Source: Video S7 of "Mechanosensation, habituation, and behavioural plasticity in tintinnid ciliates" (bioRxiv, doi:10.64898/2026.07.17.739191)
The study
The authors hold single tintinnids, marine planktonic ciliates that live in a vase-like shell (lorica), on a suction micropipette, apply controlled mechanical stimuli (local touch with a fine glass probe, or vibration of the whole cell), and film how the cell and its cilia behave.

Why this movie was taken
It is an example of the vibration experiment in Stenosemella sp., collected from coastal plankton at Teignmouth, UK. The holding pipette is shaken by a firm tap on the table; no touch probe is used. Single panel, greyscale transmitted light, no fluorescent marker. The lorica is dark and covered in agglutinated particles, so its inside is hard to see; the oral ciliary band, made of long feather-like membranelles (rows of compound cilia), protrudes from its opening. The cell is held at its posterior end. Captured at 203 fps; the printed clock is relative to the start of the stimulus (0 s) and runs from -0.436 to 35.716 s. Many frames are repeats and playback speed is not stated, so use the clock. Scale bar 20 µm.

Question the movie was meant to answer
What do the cell and its membranelles do before, during and after a strong vibration, and on what timescale?

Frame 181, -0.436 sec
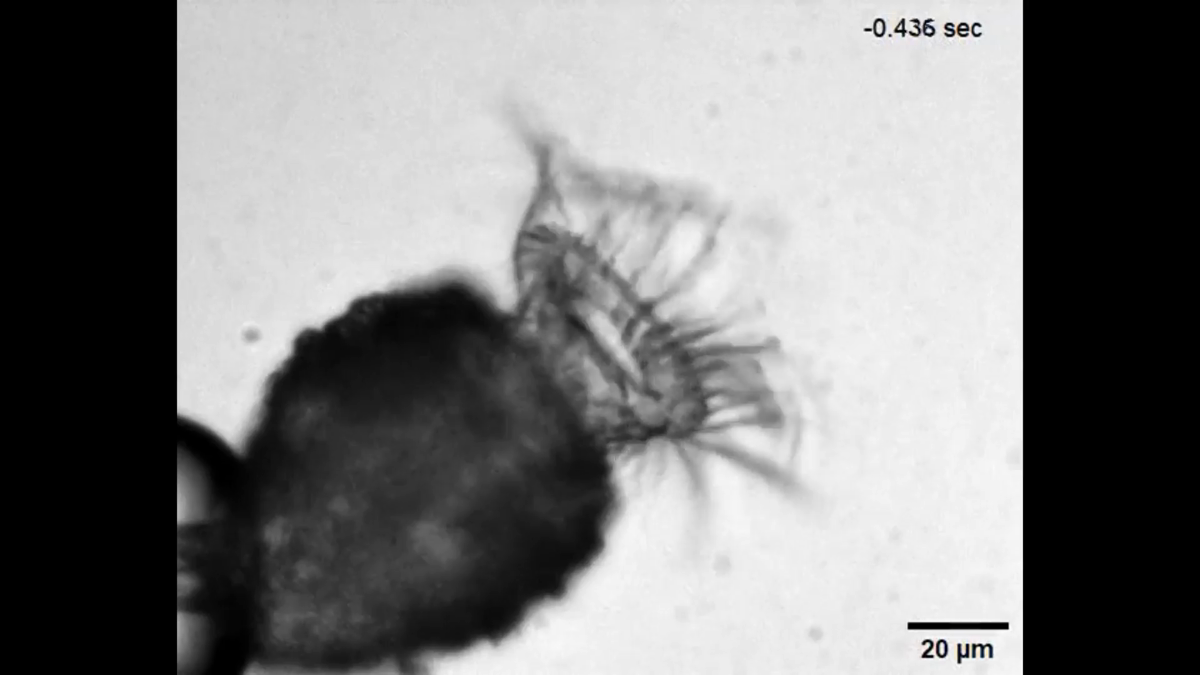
The animal is a single *Stenosemella*, a ciliate living in a particle-covered lorica that the pipette grips at its posterior end. At the anterior end the cell body fills and emerges from the lorica opening as a broad oral disc, the peristome, ringed by membranelles, each a plate of many cilia beating as one unit. In tintinnids generally, these membranelles beat in metachronal sequence, driving both swimming and the feeding current that brings prey to the mouth; a contractile stalk usually anchors the cell inside the lorica and lets it withdraw, though here the opaque wall would hide any stalk. Ciliary beating and contraction in ciliates are commonly controlled by membrane voltage and calcium, so the tap asks whether whole-cell shaking is sensed and converted into altered beating, withdrawal or both, and how quickly the cell recovers.

Just under half a second before the stimulus, the cell is extended and apparently in its undisturbed feeding or swimming state. The peristome stands well clear of the lorica rim, and its membranelles fan outward, with neighbours caught at different angles and some tips blurred, as expected of out-of-phase beating. One still frame cannot establish beat frequency or direction, so active beating is an inference.

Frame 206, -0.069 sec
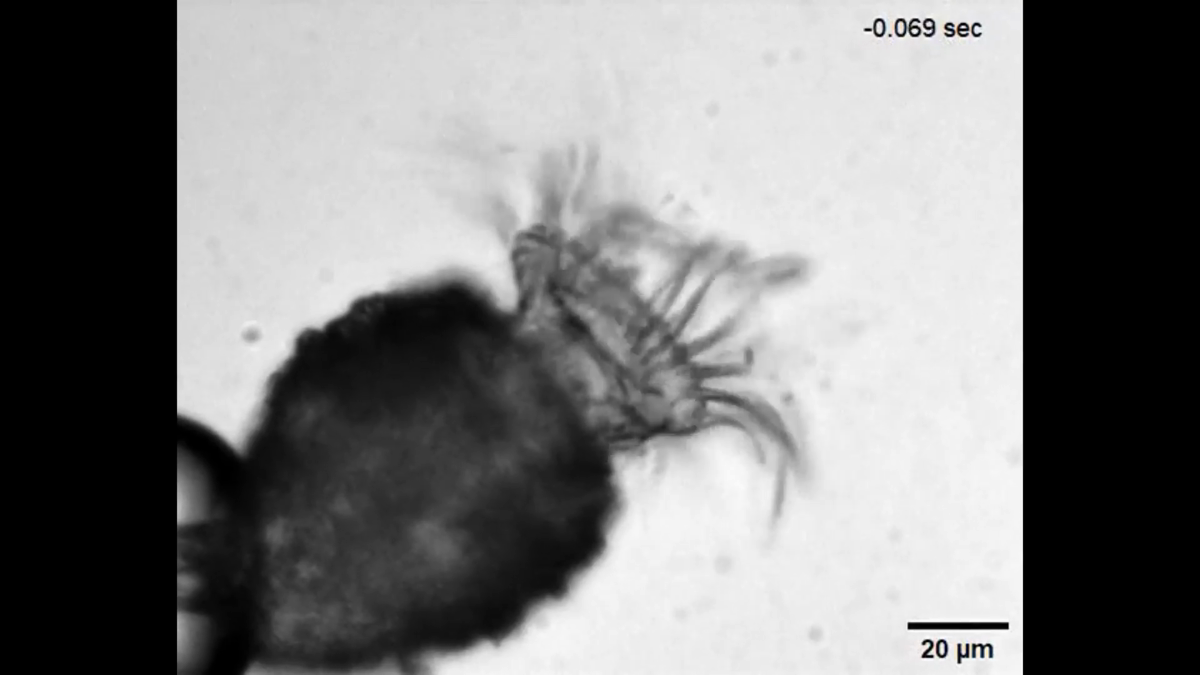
The membranelles are actively beating before the tap, which upgrades the earlier inference to an observation. Around the peristome they repeatedly pass between a forward-fanned arrangement and one in which those on one side curve back toward the lorica, and near-identical arrangements recur at intervals of about 0.1 to 0.3 s. This is cyclic motion rather than a one-way change in posture. Neighbours form a graded series of angles, from straight and forward-pointing to strongly bent, as expected of a metachronal wave, although the sampling is too sparse to give beat frequency or wave direction.

The peristome stays extended at the same distance from the lorica rim, so the cell is neither withdrawing nor pausing its cilia. Axonemal dynein presumably powers each stroke, with hydrodynamic and basal coupling keeping neighbours in sequence. Low resting ciliary calcium probably permits this sustained beating, but the movie does not measure it. This is the baseline against which any response to the tap should be judged.

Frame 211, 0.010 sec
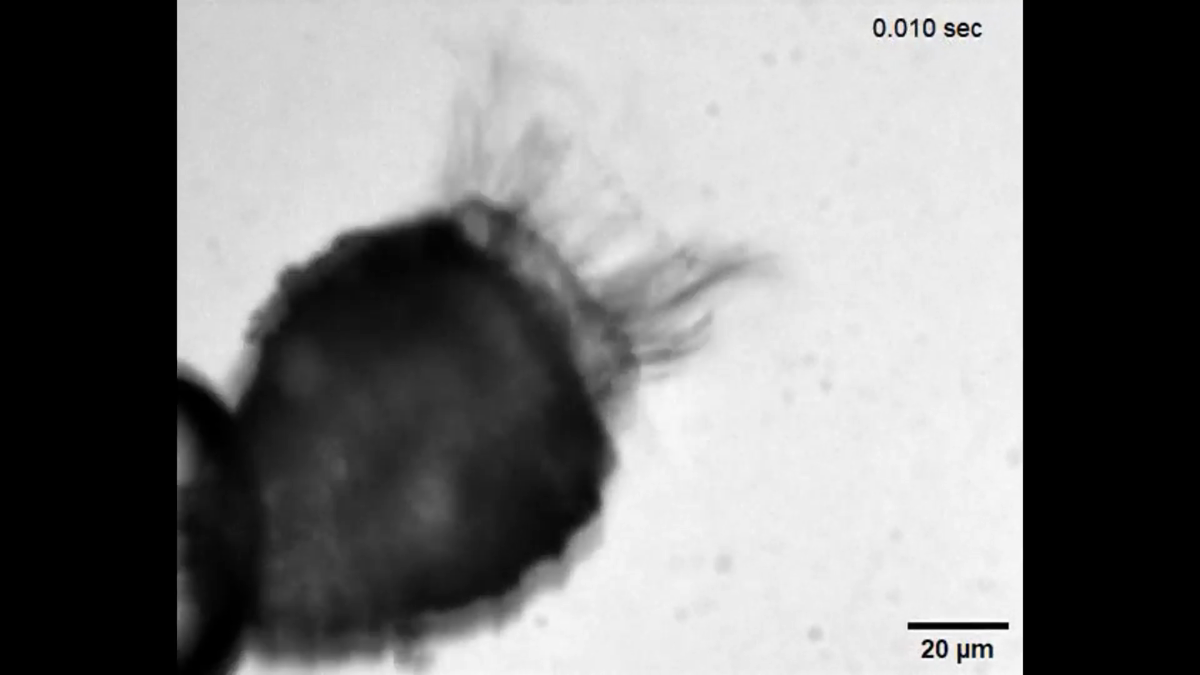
The cell has begun withdrawing into its lorica, within about 10 ms of the tap. The peristome, which stood clear of the rim at -0.069 s, now lies close to it. Its membranelles emerge almost directly from the opening in forward-pointing bundles, and none of those curled back toward the lorica remain visible. Shaking has also displaced and defocused the lorica, so tilt may exaggerate the retraction, but the shorter distance between peristome and rim is hard to explain by movement of the holder alone.

Such speed suggests calcium-triggered contraction. In *Vorticella*, spasmin fibres shorten within milliseconds of calcium release, and a comparable contractile system probably pulls here, perhaps after mechanosensitive channels depolarise the membrane. The forward bundling could reflect a calcium-dependent ciliary response, or simply drag and crowding as the bases are pulled backward. One blurred frame cannot show whether beating has stopped or reversed, and passive recoil could contribute to this first movement.

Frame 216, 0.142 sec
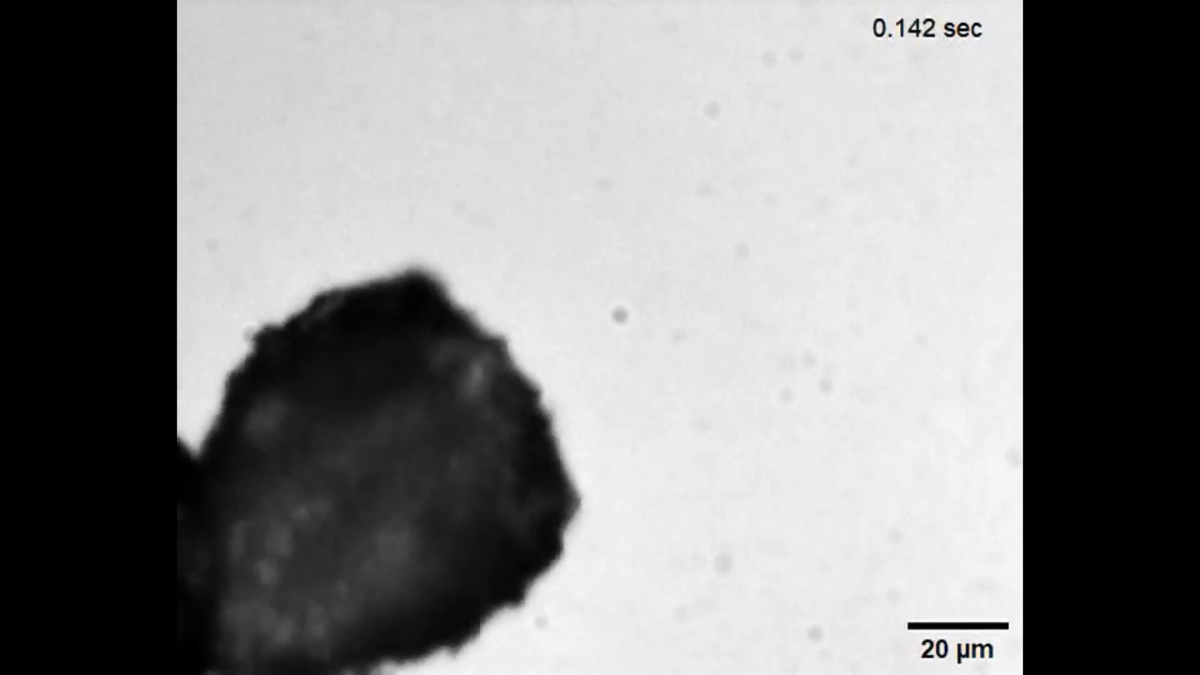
The cell has completed its escape and is now entirely inside the lorica, peristome and membranelles included. Withdrawal was finished by 0.074 s and the cell is still hidden at 0.142 s, so a fast pull has given way to a held retracted state. Membranelles that projected roughly 30 to 40 µm beyond the rim at 0.010 s vanished within 64 ms, implying mean tip speeds of at least about 0.5 mm/s, partly through folding. The lorica outline is back in focus and has a similar shape, which makes tilt an unlikely explanation.

Complete, sustained retraction makes passive recoil an inadequate explanation for the whole response and strengthens the case for an active contraction, probably calcium-triggered. Extension probably must wait for calcium to be pumped away and the contractile apparatus to relax. Withdrawal shelters the ciliary band at the cost of feeding and swimming outside the lorica; whether the membranelles still beat inside cannot be seen.

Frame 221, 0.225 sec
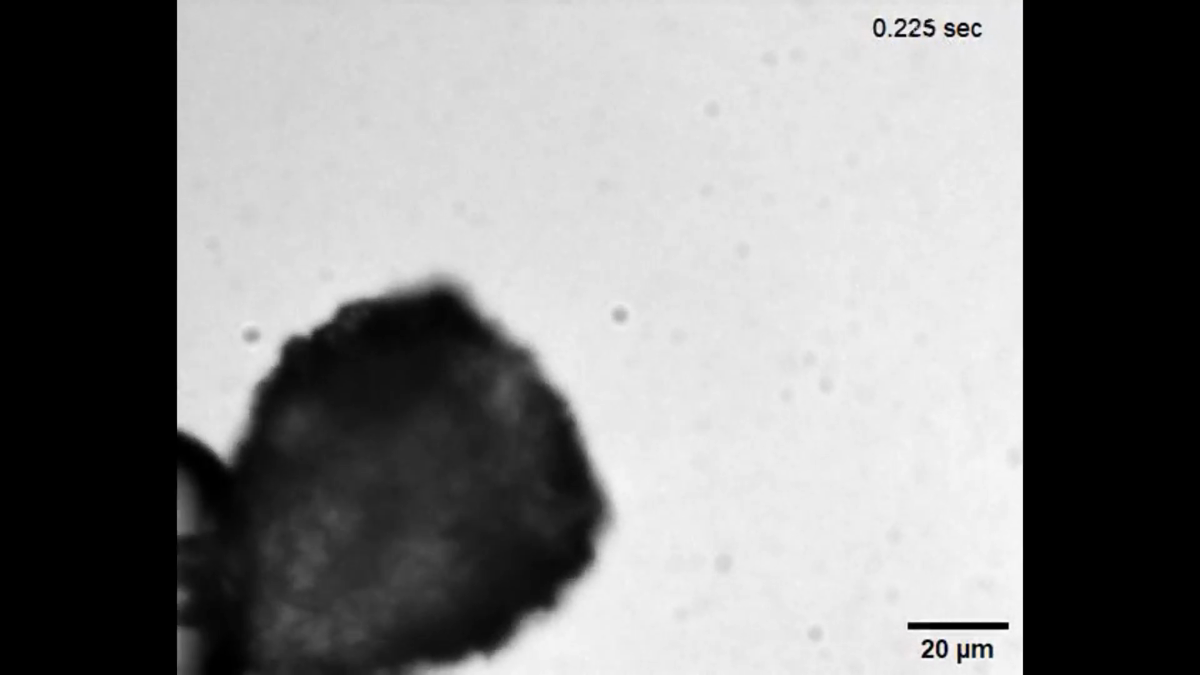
The cell stays fully withdrawn through 0.225 s, with no peristome or membranelle tip at the lorica opening, so the retracted state has now lasted at least 0.15 s. That is already more than twice as long as the withdrawal itself. Over these 83 ms the lorica and pipette shift together by roughly 7 µm. This is residual motion of the holder, not the cell swimming or re-extending.

The shaking therefore outlasts the first jolt, and the cell may still be receiving mechanical input. Its continued retraction could reflect renewed triggering, slow calcium removal and relaxation of the contractile apparatus, or both; this interval cannot separate them. The specks around the cell hold the same positions before, during and after the jolt, so they probably lie on glass or optics and say nothing about a feeding current. Whether the membranelles have stopped beating inside the lorica remains hidden.

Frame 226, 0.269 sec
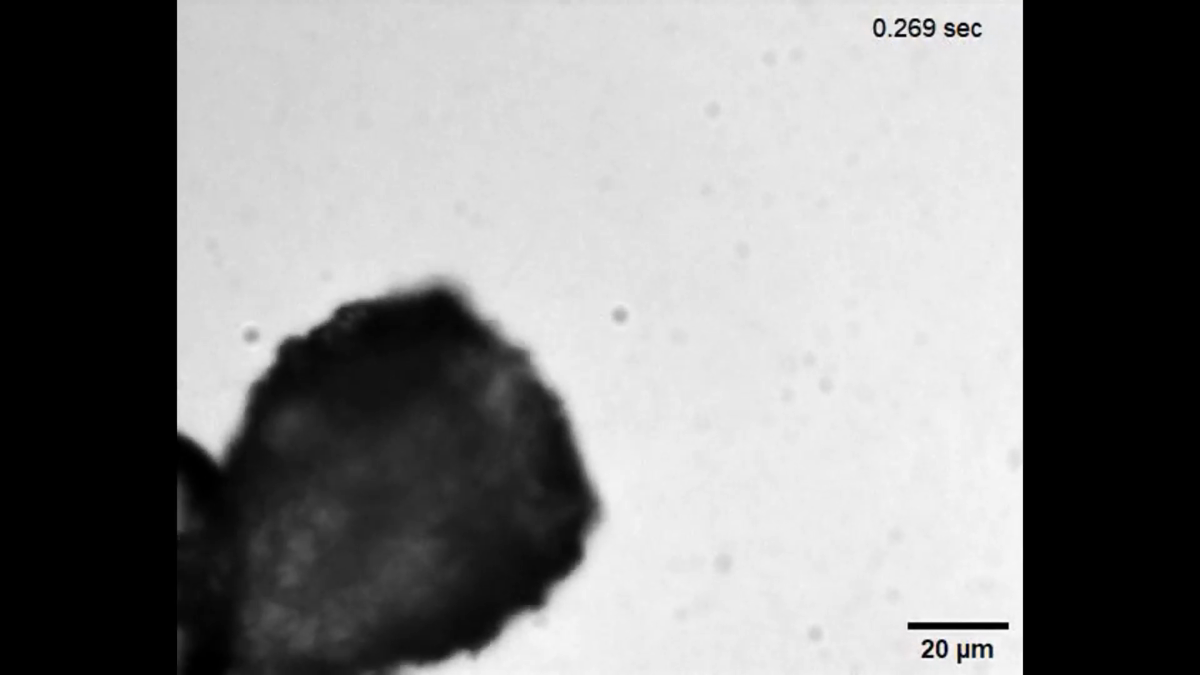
The cell remains fully withdrawn at 0.269 s, with neither peristome nor membranelles showing at the lorica opening, so retraction has now been held for at least 0.195 s, over two and a half times the longest the withdrawal could have taken. Nothing suggests that re-extension has begun. The lorica and pipette move together by only about 2 µm in these 44 ms, against roughly 7 µm in the preceding 83 ms. The holder's net drift is therefore smaller, although two sampled positions cannot show whether the vibration itself is dying away.

This asymmetry, a fast pull followed by a much longer hold, fits a contractile system that probably shortens on calcium release and relaxes only as calcium is pumped back. Continued mechanical input could also still be delaying recovery. The opaque lorica hides both the contractile apparatus and any ciliary beating inside.

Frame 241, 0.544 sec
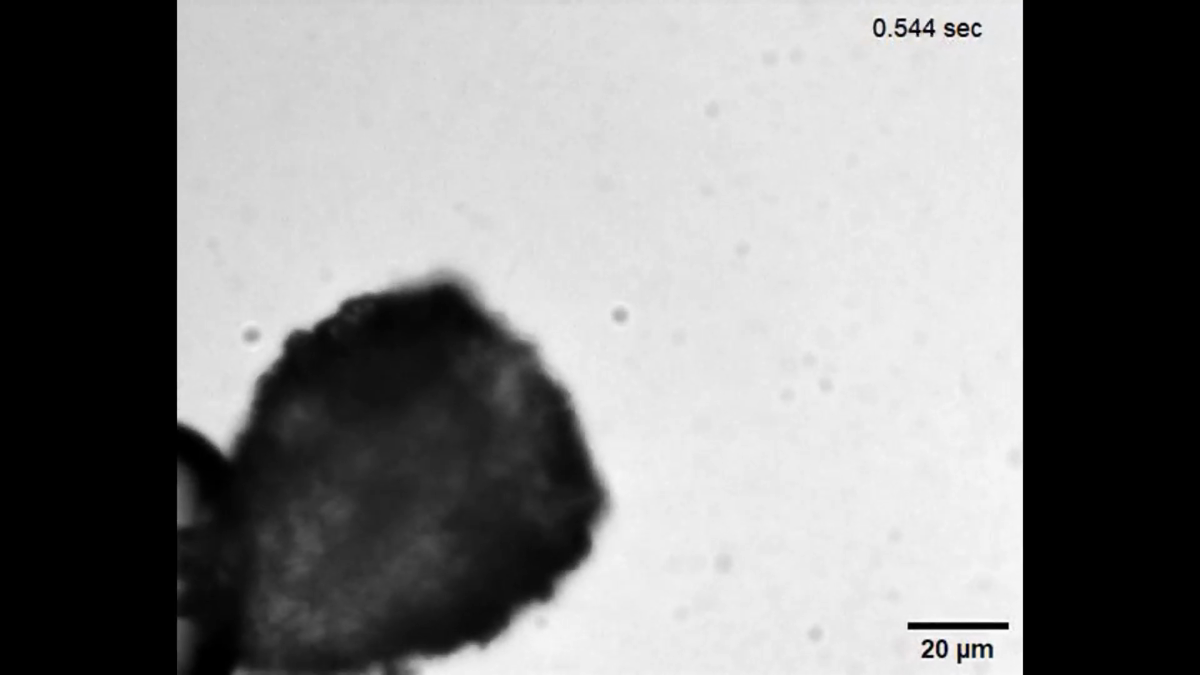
The cell stays fully withdrawn through 0.544 s, so the retracted state has now lasted at least 0.47 s, more than six times the longest the withdrawal could have taken. No membranelle tip or peristome edge emerges at the lorica opening, so recovery has not visibly begun. This slow recovery is expected if the cell must pump calcium away before its contractile apparatus can relax and re-extend; in *Vorticella*, the stalk contracts in milliseconds but takes seconds to re-extend (PMC6189993).

The lorica and pipette still move together, advancing about 3 µm by 0.402 s and then partly returning by 0.475 s. The cell is therefore still being shaken gently, and renewed mechanical input remains a possible reason for the prolonged hold. Whether the membranelles are arrested or beating inside remains hidden.

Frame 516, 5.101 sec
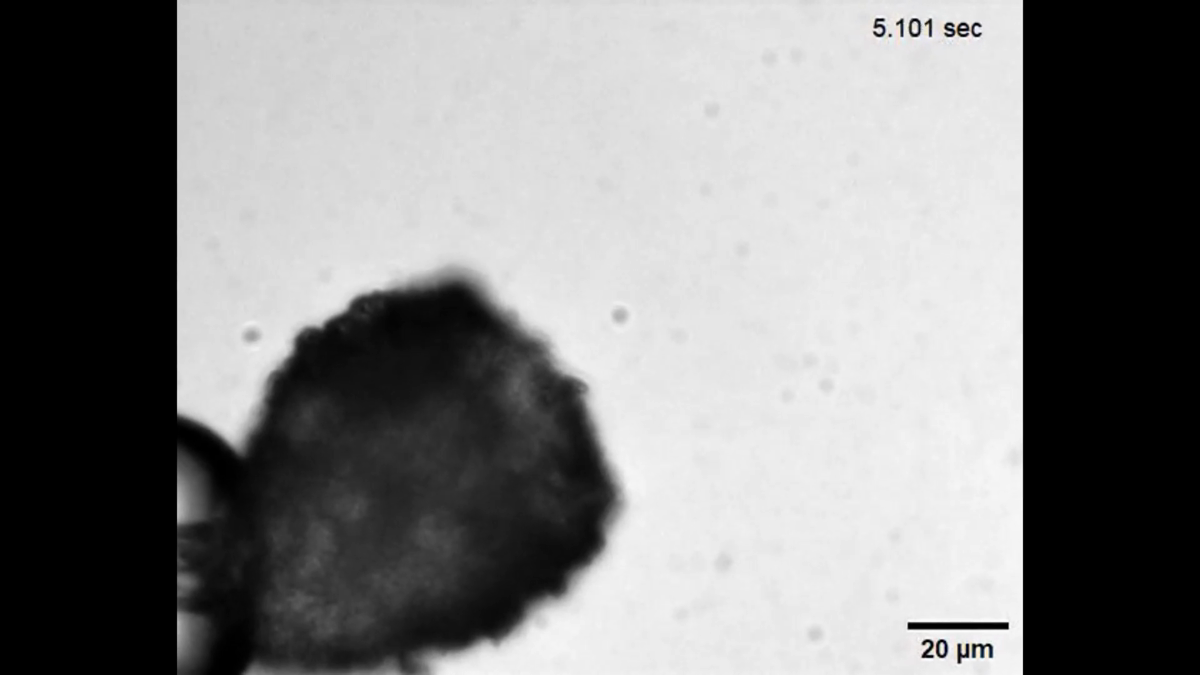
The cell remains withdrawn 5.1 s after the tap, so the hold has now lasted about 5 s, nearly 70 times the longest the withdrawal could have taken. No beating membranelle or peristome stands clear of the lorica. The lorica and pipette have stopped moving noticeably by about 2 s, yet the cell stays in for at least 3 s more. This weakens continued shaking as the reason for the hold and favours a slow internal recovery, probably calcium clearance and relaxation of the contractile apparatus, or a regulated delay before re-exposing the cilia.

One possible hint of re-extension is a small bump, 2 to 3 µm high, that appears on the anterior margin at about 2 to 3 s and persists. It could be a membranelle tip or cell edge, or just a shifted lorica particle.

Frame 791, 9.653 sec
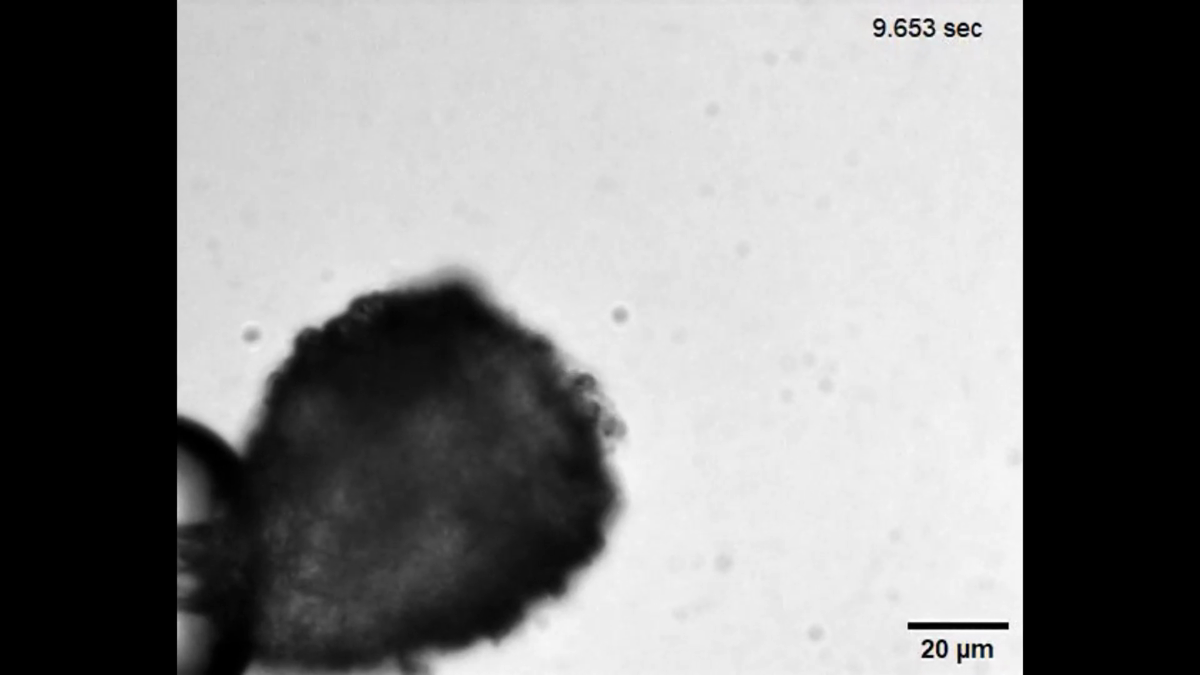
The cell is beginning to re-extend, 7 to 10 s after the tap. From about 7.3 s the small bump at the lorica opening enlarges, and by 9.653 s a lumpy, translucent fringe spans about 15 µm of the anterior margin and projects roughly 5 µm beyond it. The lorica and pipette stay still, so this is the cell moving. It makes the earlier bump more likely to have been the cell's leading edge than a shifted particle. A pale patch just inside the opening also darkens, perhaps as the cell body moves forward and blocks light.

The fringe is probably folded membranelle tips, bunched together and not yet fanned; whether they are beating cannot be judged. Emergence runs at only a few µm/s, at least a hundredfold slower than withdrawal. That asymmetry fits fast calcium-triggered contraction followed by slow relaxation, with re-extension perhaps driven by elastic recoil or by ciliary thrust.

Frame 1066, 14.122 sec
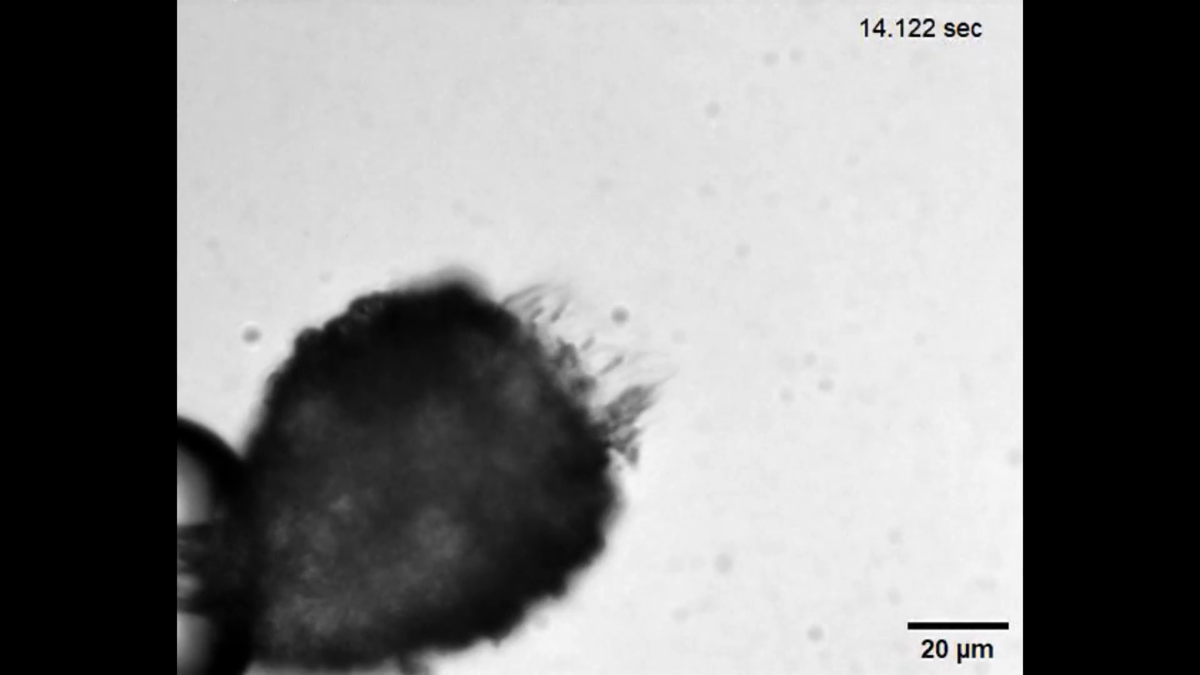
The cell is pushing its folded ciliary band back out, and the membranelles are separating and making their first isolated movements. A tapered tip appears at one edge of the lorica opening by 10.383 s, extending the fringe beyond the original clump. By 13.402 s several distinct membranelles stand out, and by 14.122 s they span about 40 µm of the rim and the longest reach about 15 µm beyond it. This supports the earlier reading of the fringe as bunched membranelle tips.

On one side of the opening, a small group of membranelles folds across its neighbours and stands up again twice, at about 12.5 to 12.95 s and 13.5 to 13.9 s. Emergence alone would not reverse, so the axonemes are probably bending actively again, in single strokes about a second apart and confined to one group. The wider opening may free them, or falling calcium may be restoring motility; neither is measured. The peristome is not yet clear of the rim, so recovery remains partial 14 s after a withdrawal that took under 0.1 s.

